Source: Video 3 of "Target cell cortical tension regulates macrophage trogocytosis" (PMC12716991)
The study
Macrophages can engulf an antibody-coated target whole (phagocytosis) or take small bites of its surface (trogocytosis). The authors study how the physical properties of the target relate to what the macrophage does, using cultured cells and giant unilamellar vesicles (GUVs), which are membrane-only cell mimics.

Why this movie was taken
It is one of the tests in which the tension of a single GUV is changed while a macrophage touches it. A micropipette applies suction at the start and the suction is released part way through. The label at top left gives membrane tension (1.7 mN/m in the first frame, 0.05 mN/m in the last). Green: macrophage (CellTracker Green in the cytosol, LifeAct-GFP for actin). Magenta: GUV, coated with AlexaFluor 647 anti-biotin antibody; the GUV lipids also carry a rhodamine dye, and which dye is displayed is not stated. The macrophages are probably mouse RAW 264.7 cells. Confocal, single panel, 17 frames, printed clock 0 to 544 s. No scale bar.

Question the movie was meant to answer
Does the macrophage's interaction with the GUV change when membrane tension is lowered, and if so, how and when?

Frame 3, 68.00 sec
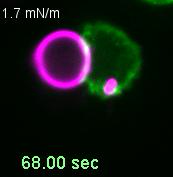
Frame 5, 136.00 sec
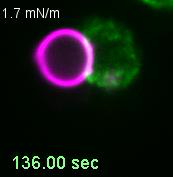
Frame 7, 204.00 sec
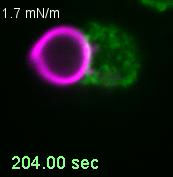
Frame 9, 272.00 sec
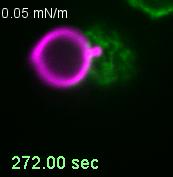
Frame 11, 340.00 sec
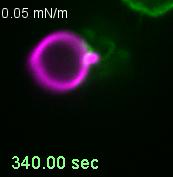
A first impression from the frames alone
The protrusion is nucleated under high tension; the tension drop coincides with its thickening. Seen: a faint finger and specks appear from 102 s, and a stalk with a small head is present at 238 s while the label still reads 1.7 mN/m. At 272 s (0.05 mN/m) the protrusion at nearly the same angle on the rim is much brighter and thicker but hardly longer. Known: tube force scales with the square root of tension and equilibrium tube radius with its inverse square root, so the drop should make a tube roughly six-fold easier to pull and wider. Inference: starting and enlarging a bite may be separate steps, with receptor and actin engagement starting a tether at any tension and tension limiting how much membrane follows. The label may also lag or lead the real release.

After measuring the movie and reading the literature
Vesicle bite starts before its tension is released
In one movie a small bud of vesicle membrane is already pulled into a macrophage while the label still says the vesicle is tight, but whether the later drop in tension made it grow cannot be told from a shift in focus.

What could not be tested comes first. No pressure log, no z-stack and no constant-tension vesicle is available, so the true tension when the bud began, and whether falling tension enlarged it, remain unknown.

The bud itself is real. At 238 s, with the label at 1.7 mN/m, vesicle membrane projects into the macrophage as a stalk with a head, 7 px beyond the rim's outer edge. Fainter fingers and specks appear from 102 s at varying angles; I cannot show that they become this stalk. At 272 s, when the label reads 0.05 mN/m, the bud's signal is 2.6 to 3.1 times higher, but its width grows only from 8.5 to 9.8 px and its tip moves 2 px, with the head saturated.

Several measurements count against a tension-driven jump. The macrophage's footprint shrinks through most of the movie without a break at the label change. A particle inside the cell lost 56% of its signal in one frame step, so focus or position alone can change brightness this much. The vesicle's pointed pipette-side end persists to 340 s and is gone at 374 s, about 100 s after the label changes. The tube-radius argument describes structures tens of nanometres wide, not a head of probably one to two micrometres (inference).

Across the movies, 2 of 4 contacts under a high-tension label started buds. The second is the upper cell in Video 2, where a bud appears about 200-240 s after suction raised tension to 3.63 mN/m, and grows into a cluster that lasts to the end. The lower cell there made none. In Video 1 the only bud-like spot lies where spots were present before suction, and it is lost as the vesicle is engulfed. The Video 2 cell had bitten just before suction, so it may have been primed.

The paper calls low-tension vesicles exclusively trogocytosed and splits the regimes at 1 mN/m; no figure I opened shows the release. Its Discussion already says that low tension favours deformation and scission. Its scaling gives a minimum deformation near 11 um at 1.7 mN/m by my arithmetic, so small buds are awkward for a strict reading, but its HL60 inset shows both behaviours together, and a later study reports some biting at intermediate tension.

Verdict: buds can be seen starting under a high-tension label at some contacts. Separate control of starting and growing is plausible and untested; the coincidence at 272 s is confounded.

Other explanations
1) Axial drift: the bud moved into the plane at 272 s. For: shrinking cell footprint, the internalised particle fading by a similar factor in one step, the left cone changing size between frames. Against: a stalk with a head is already in plane, dim, at 238 s. About 45% as main cause of the brightening.
2) Real tension-driven growth at 272 s. For: coincides with the label, 2.6-3.1x gain. Against: no break in cell footprint, width only +15%, left cone unchanged until 374 s. About 35%. The remaining 20% for the brightening is growth unrelated to tension.
3) Release before 238 s with a lagging label. For: no pressure log. Against: the left cone is 4.25 and 3.0 px in frames 7-8 and similar in 9-11, so no visible early release. About 15%, as an account of the early bud.
4) Satellite vesicle or lipid lump, not a pulled bud. For: a lump on the lower rim in frame 1 is gone by frame 2, and Video 1 has floating magenta particles. Against: it sits on the macrophage side and extends over frames 7-9. About 15%, as an account of the early bud.

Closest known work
Nearest: PMC12716991 (source, opened), same experiment; left as new is only the bud seen before release, and buds at one Video 2 contact under 3.63 mN/m. PMC12869388 (opened, passages): simulation with GUV experiments, engulfment at high, pushing with some biting at intermediate and biting at lowest tension; no release on a single GUV. PMC11838726 (preprint, opened, passages): same claims, no finer description found. PMC3022012 (opened, passages): RAW cells take puncta from rituximab-coated B cells; no tension control. PMC8832490 (opened, passages): actomyosin pulls nanotubes from GUVs; no macrophage or tension step. PMC13061334 (abstract opening only): a lead, not a test.

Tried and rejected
Corrected: my first Video 2 bud areas (359 px at 578 s) came from a circle fit that was too small (R about 59); the refit (R about 62) gives 98 px. GUV radius as a release readout: 24-25 px, no step at the label change. Rim brightness as focus gauge: saturated early and dimming. Duplicate frames: none, frame differences 4.4-11.7. Neighbour-cell area as focus reference: too erratic. Video 1 fits at frames 19 and 25 are bad (R 43.8 and 26.1) and were discarded; its red channel also contains some of the cell colour, and bud areas are display-dependent because contrast changes at suction. Video 2's lower-cell areas are the old particle cut by the measuring sector, not buds.

